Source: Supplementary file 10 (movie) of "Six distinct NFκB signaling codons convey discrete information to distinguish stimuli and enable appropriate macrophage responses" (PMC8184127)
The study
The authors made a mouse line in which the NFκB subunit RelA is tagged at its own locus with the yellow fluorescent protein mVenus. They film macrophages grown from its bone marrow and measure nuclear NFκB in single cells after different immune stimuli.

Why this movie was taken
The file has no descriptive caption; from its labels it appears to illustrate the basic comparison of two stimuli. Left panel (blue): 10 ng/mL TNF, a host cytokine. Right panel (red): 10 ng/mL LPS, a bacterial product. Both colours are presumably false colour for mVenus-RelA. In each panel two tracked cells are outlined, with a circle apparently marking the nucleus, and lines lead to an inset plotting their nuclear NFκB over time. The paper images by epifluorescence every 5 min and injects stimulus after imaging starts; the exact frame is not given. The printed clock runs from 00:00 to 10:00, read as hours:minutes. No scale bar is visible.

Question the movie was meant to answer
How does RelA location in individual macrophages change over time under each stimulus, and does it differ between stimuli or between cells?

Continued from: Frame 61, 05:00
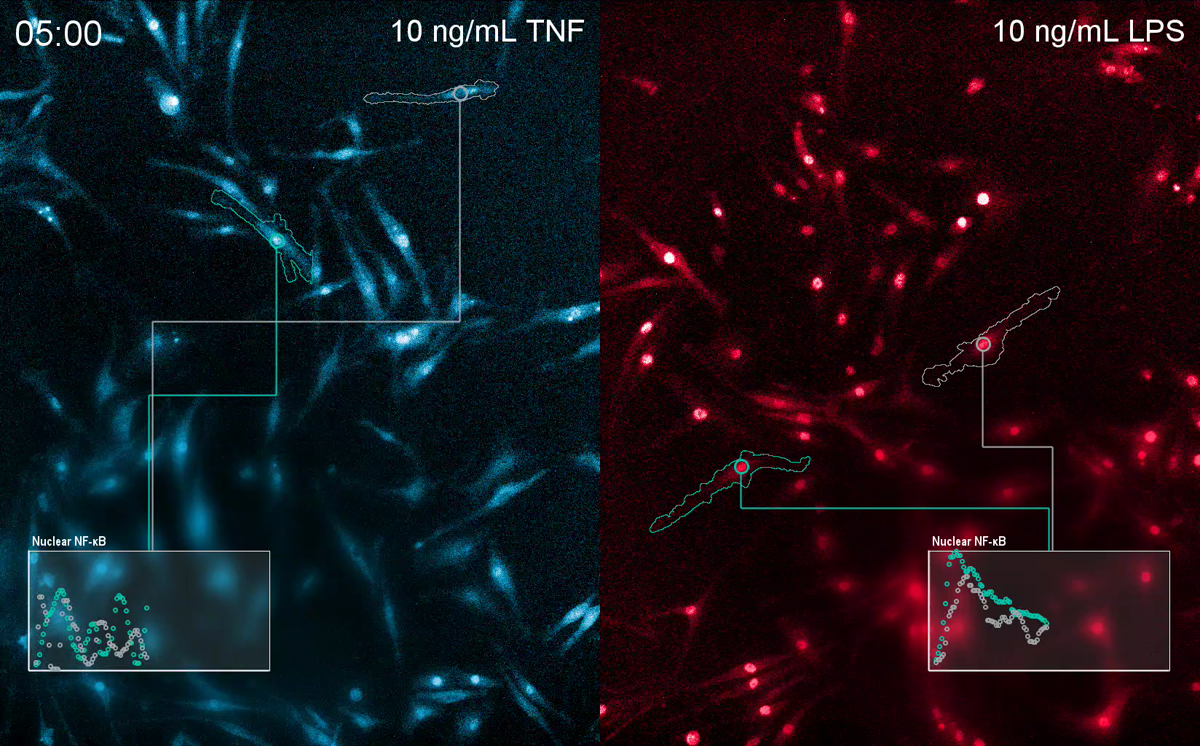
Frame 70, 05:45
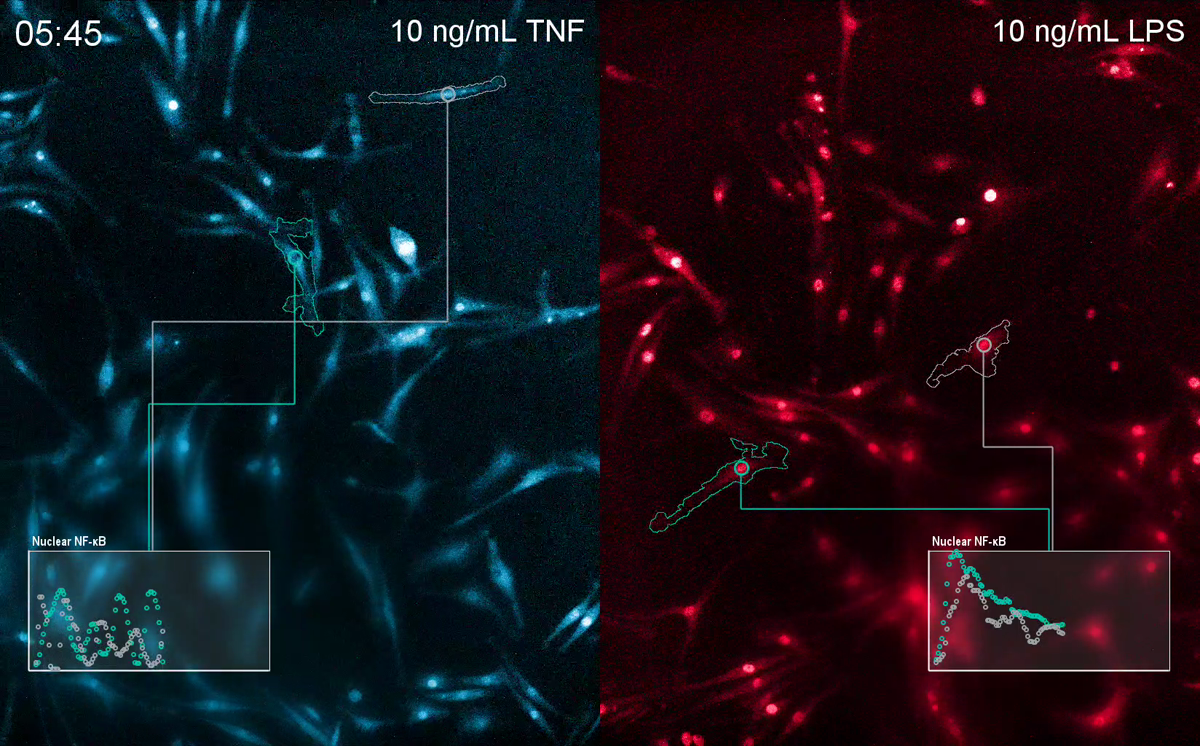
Under TNF, the tracked macrophage that was refilling its nucleus completes a fourth full pulse. Its nucleus stays sharply bright from about 05:05 to 05:30, then blends into the cytoplasm by 05:40. Its peak nearly matches the first and third, so this cell's loop shows no steady damping; IKK can probably still clear most IκBα each cycle. This peak follows the third by about 80 minutes, so "roughly hourly" was too tight for this cell. The macrophage retracts and then extends in a new direction during the pulse. A nearby untracked nucleus brightens and dims at a similar time. The other tracked cell is at its floor during this peak, then climbs to about a third of plot height between 05:35 and 05:45, so the two remain out of phase. Another neighbour abruptly becomes compact and bright at 05:45, probably rounding for mitosis.

Under LPS, both tracked cells settle near a third of plot height. The late responder's recovery flattens and begins to slip while the early one barely changes, fitting slowly waning IKK activity with partial RelA retention rather than repeated clearance. A round LPS cell divides at about 05:35, so LPS has not stopped every cell from completing mitosis.

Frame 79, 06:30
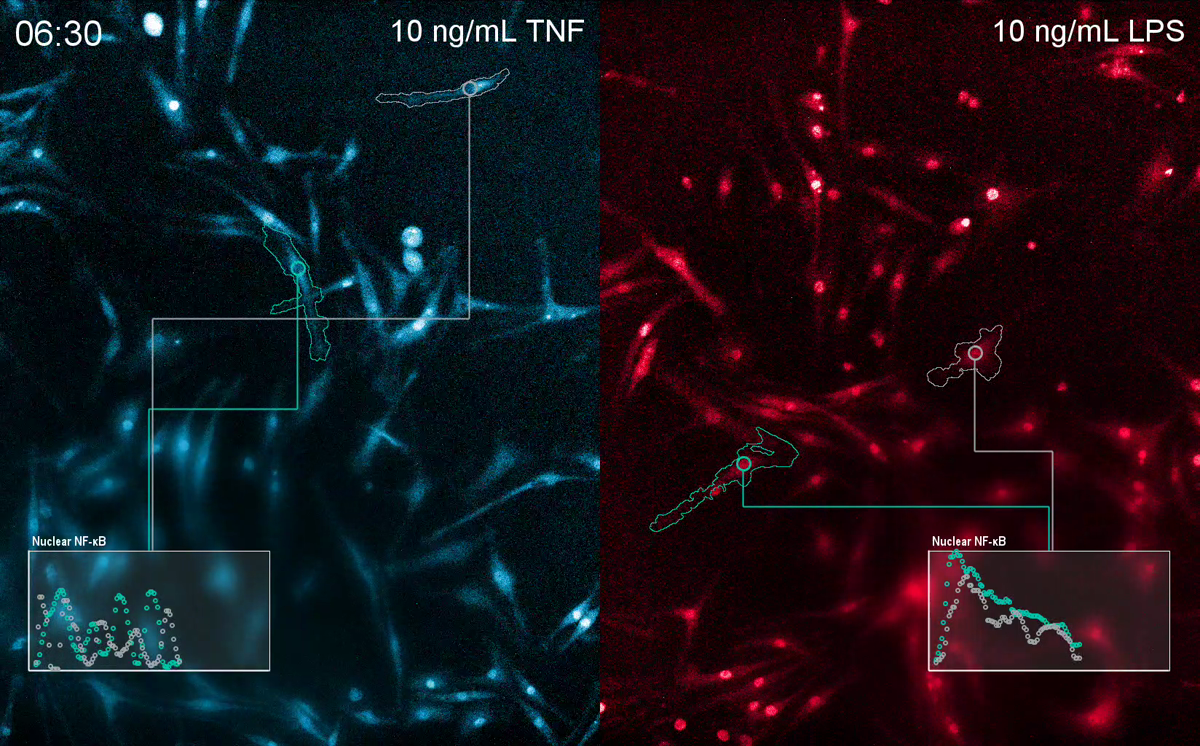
Under TNF, the tracked macrophages swap roles. The one that had stayed low through its neighbour's fourth pulse keeps sending RelA into its nucleus, peaks near 05:55 at about half plot height, then empties almost to the floor by 06:30. This is a stronger pulse than its last weak rises, so its loop was not exhausted; probably IKK briefly outpaced a partly depleted IκBα pool. Its neighbour rests near the floor after four pulses, so the two remain out of phase.

Under LPS, RelA retention gives way in both tracked cells. After their slow drift they drop together from about 06:00, to roughly a fifth and a tenth of plot height, so the steady retention I inferred at 05:45 did not last. Export now clearly wins, probably as IKK wanes. Across the dish, strongly contrasting nuclei have fallen to about half their early number and cytoplasmic signal returns in many cells, although a sizeable minority of nuclei stay bright.

The TNF cell that rounded up at 05:45 divides by 06:15, confirming mitosis; another, to one side, divides by 06:10 and its daughters elongate. A small round LPS macrophage also divides, at 06:15, and its daughters start to part.

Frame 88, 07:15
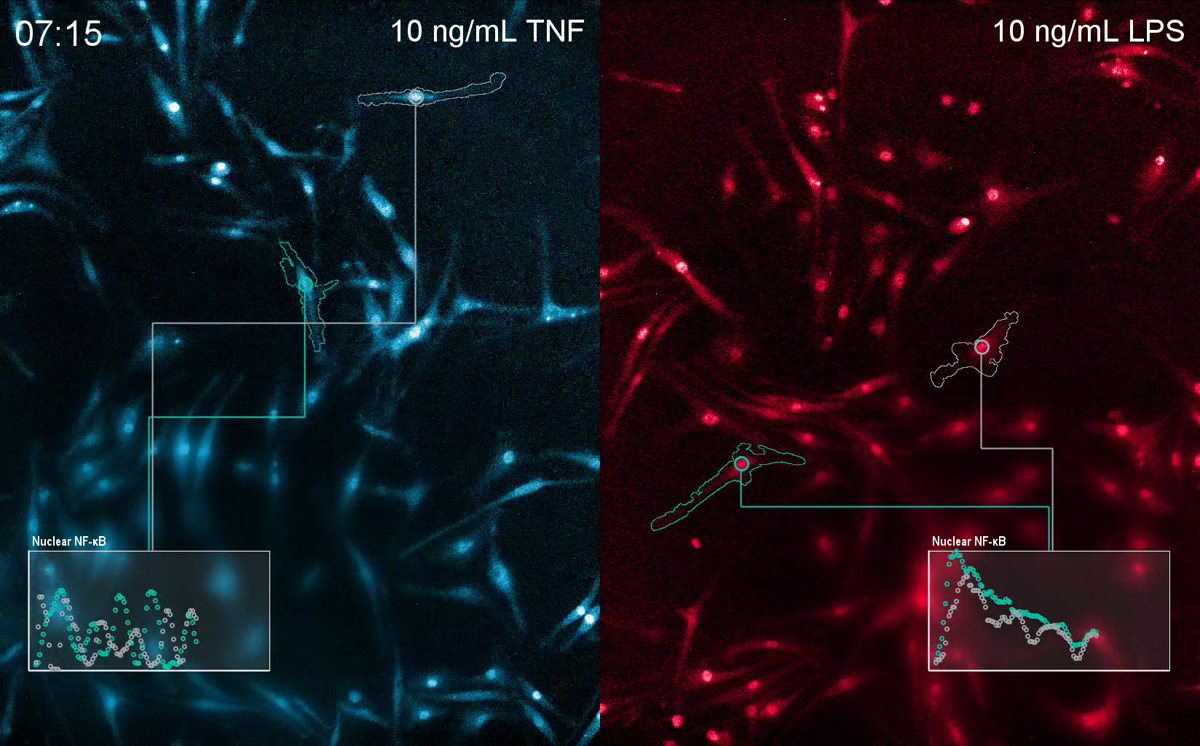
Under TNF, the NFκB loop fires again in both tracked macrophages, this time almost together. The cell resting after four pulses fills its nucleus from about 06:35 to a peak near 06:55, then fades to about half of that by 07:15. This peak reaches just under half of plot height, below its usual two-thirds, so less RelA entered or export began sooner. The other brightens just behind it, and its nucleus still stands out at 07:15, about an hour after its last peak. Their alignment is probably chance, since their intervals differ. Renewed pulses this late imply that IKK can still clear resynthesised IκBα.

Under LPS, nuclear RelA rebounds: after a trough near 06:30, both tracked cells climb together to about a third of plot height. My claim that retention had given way was premature, because the drop was a dip. Continuing IKK activity probably drives the re-entry, though such matched timing could partly reflect a focus or background shift.

Another TNF macrophage rounds up by 06:40 and divides by about 07:10, while the earlier daughters flatten and elongate with compact, bright nuclei.

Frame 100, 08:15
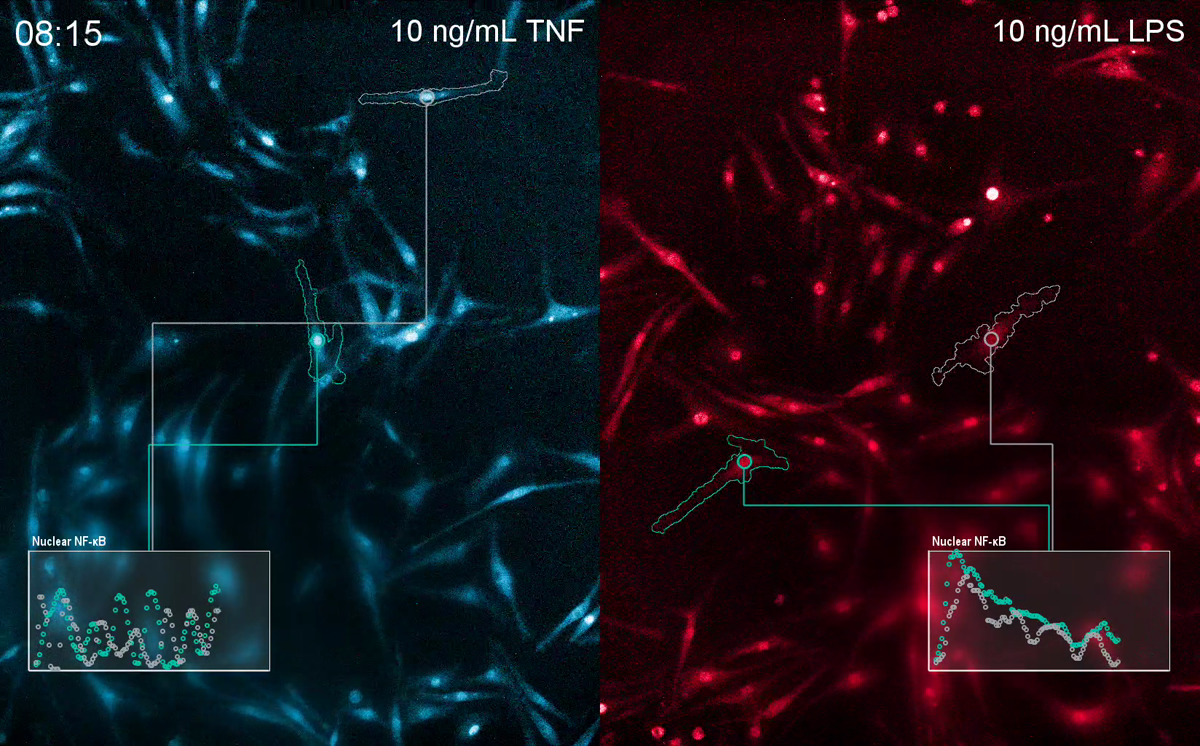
Under TNF, the NFκB loop completes another cycle in both tracked macrophages. The cell that was fading at 07:15 keeps its nucleus dim until about 07:35, then refills it from about 07:45. By 08:15 it holds a sharp mVenus-RelA spot, and its trace matches or slightly exceeds its tallest earlier peaks. Eight hours in, IKK can evidently still overcome resynthesised IκBα without steady damping. The other cell empties, then climbs again to about half plot height. Near-alignment in a second cycle makes pure chance a little less likely, but two cells cannot show coupling.

Under LPS, the tracked cells part. The early responder keeps climbing to about 40% of plot height near 07:40 before falling to about a quarter by 08:15. The late one turns down from about 07:25 and nearly reaches the floor, and its nucleus no longer stands out. This second trough is deeper than the first in the late cell, fitting weak cycling on waning IKK activity. Their separation also argues that the shared rebound was not just a focus shift. Across the dish many nuclei hold some RelA, but far fewer contrast strongly than in the first hours.

The new TNF daughters separate and elongate.

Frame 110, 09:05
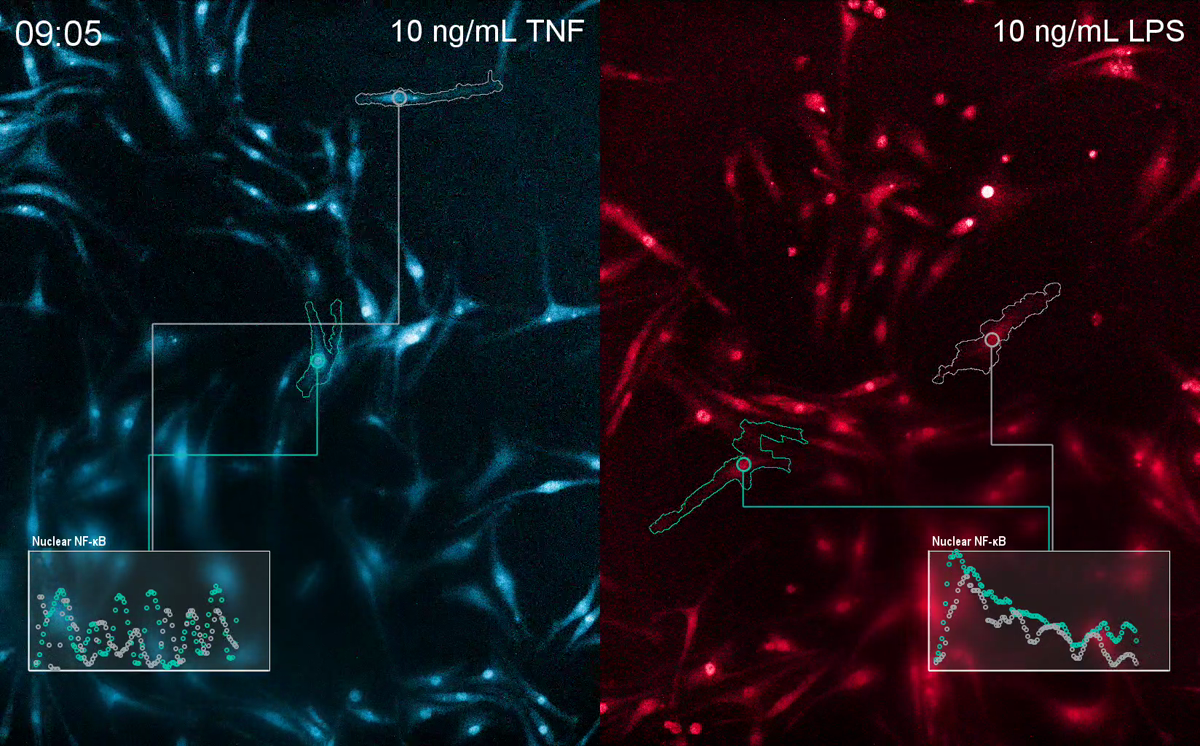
Under TNF, negative feedback ends the tall pulse in the tracked macrophage that held a sharp nuclear spot at 08:15. Its mVenus-RelA fades after 08:25, and by 08:40 to 08:50 the nucleus is scarcely distinguishable from the cytoplasm, probably because resynthesised IκBα exports RelA. By 09:05 a faint nuclear signal returns and the trace turns up, possibly the start of another entry. The cell retracts and sends out new processes meanwhile. The other tracked cell's trace also declines, but slowly and only to about a fifth of plot height, so its nucleus keeps some RelA. An untracked neighbour instead gains a bright nucleus at about 08:40 and keeps it to 09:05, so whatever alignment the tracked pair shows is not dish-wide.

Under LPS, the tracked cells part further. The early responder rebounds to over a third of plot height, then slips back toward a quarter, while the late one stays near the floor with only a small bump. Weak RelA cycling therefore outlasts the main response in one cell but nearly stops in the other, probably because residual IKK activity differs. Some untracked nuclei remain bright, but strongly contrasting ones are now about a third of their early number.

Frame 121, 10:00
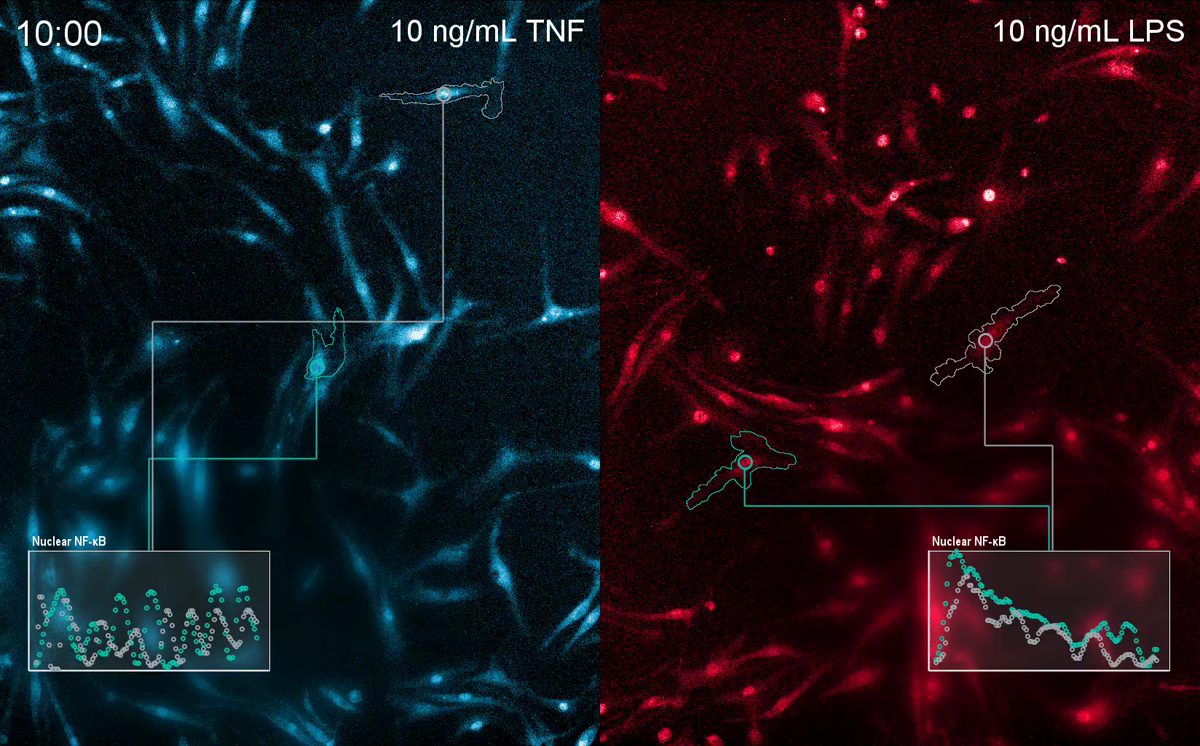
Under TNF, the NFκB loop is still firing at ten hours. The upturn I flagged at 09:05 was a real entry: the tracked macrophage fills its nucleus by about 09:15 to 09:25, holds a sharp mVenus-RelA spot to about 09:40, then loses contrast by 10:00. This peak nearly equals the previous one and follows it by roughly 70 minutes, so IKK can probably still clear each new round of IκBα. The other tracked cell also refills, to about half plot height, and its nucleus stands out at 10:00.

Under LPS, the early responder loses its remaining rebound and drops almost to the floor, joining the late one. A slight final upturn is too small to call a new pulse. IKK activity has probably waned enough for IκBα to dominate in both. Most of the dish has declined too: strongly contrasting nuclei are about a third as many as in the first two hours and cell bodies have filled back in, although a minority of nuclei stay bright.

Across the movie, the tracked TNF cells pulse repeatedly, whereas the LPS pair show one high, prolonged response that decays with weak cycling; two cells per dish cannot establish how general that is.

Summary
Resting macrophages hold RelA in the cytoplasm with IκB. From other work, TNF and LPS activate IKK, which destroys IκBα and frees RelA to enter the nucleus; RelA then induces IκBα, which carries it out again. At 00:00, mVenus-RelA fills the cell bodies in both dishes, and by 00:25 it is gathering in nuclei.

Under TNF, one tracked cell empties its nucleus by about 00:40 and the other by about 02:00. Both then pulse repeatedly until 10:00, irregularly and often out of phase. One peaks near 01:05, 02:40, 03:50, 05:15, 06:55, 08:10 and 09:25, with some weaker pulses but no steady damping.

Under LPS, nuclear RelA climbs higher relative to the plot, peaking near 00:55 in one tracked cell and 01:25 in the other. It then declines over hours, dips near 06:30 and rebounds, to about 07:15 in one cell and 07:40 in the other. The late responder is near the floor by 08:00, and the early one by 09:30 after a further rebound. The dish follows the same trend: strongly contrasting nuclei fall to about a third of their early number. Probably, TLR4 signalling outlasts early feedback, whereas TNF leaves IκBα feedback to drive cycling. A large first LPS peak with smaller later ones was also seen in a bone-marrow macrophage line (PMC5431130).

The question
RelA location differs between stimuli and between cells, and the movie answers this partly. At 02:20, both tracked TNF nuclei hold little RelA, one of them already refilling, while both LPS nuclei, and most others in that dish, retain it. The 04:15, 07:15 and 10:00 plots show repeated TNF pulses against one large, decaying LPS response with shallow cycling. Cells also differ within each dish: TNF pulses vary in timing and height, and LPS cells differ in onset, decline and late rebound. Only two cells per dish are plotted, scaling may differ between panels, and no unstimulated dish is shown, so frequency and generality remain open. IKK and IκBα are inferred, not seen.

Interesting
1. About ten TNF macrophages divide (for example near 00:30, 01:35, 02:20, 06:10 and 07:10), whereas only two clear LPS divisions are visible, near 05:35 and 06:15. LPS may slow proliferation without stopping mitosis, but starting cell states may differ. Confidence: low. Test: count mitoses with a cell-cycle reporter, including unstimulated cells.

2. Tracked TNF cells travel far, one roughly twenty nuclear diameters and the other back and forth, while the LPS pair reshape but stay almost in place (compare 00:00 and 10:00). LPS may strengthen adhesion or suppress migration. Confidence: moderate for these cells, low for the dish. Test: track all cells, with IKK inhibition to ask whether NFκB is required.

3. Most LPS nuclei lose contrast alongside the tracked pair, and cell bodies refill by 07:15 to 10:00, but a minority of nuclei stay bright to the end. Those cells may have longer TLR4 or secondary cytokine signalling, or more RelA. Confidence: moderate for the pattern, low for the cause. Test: measure total mVenus per cell, and block MyD88 signalling or secreted TNF after the first peak.

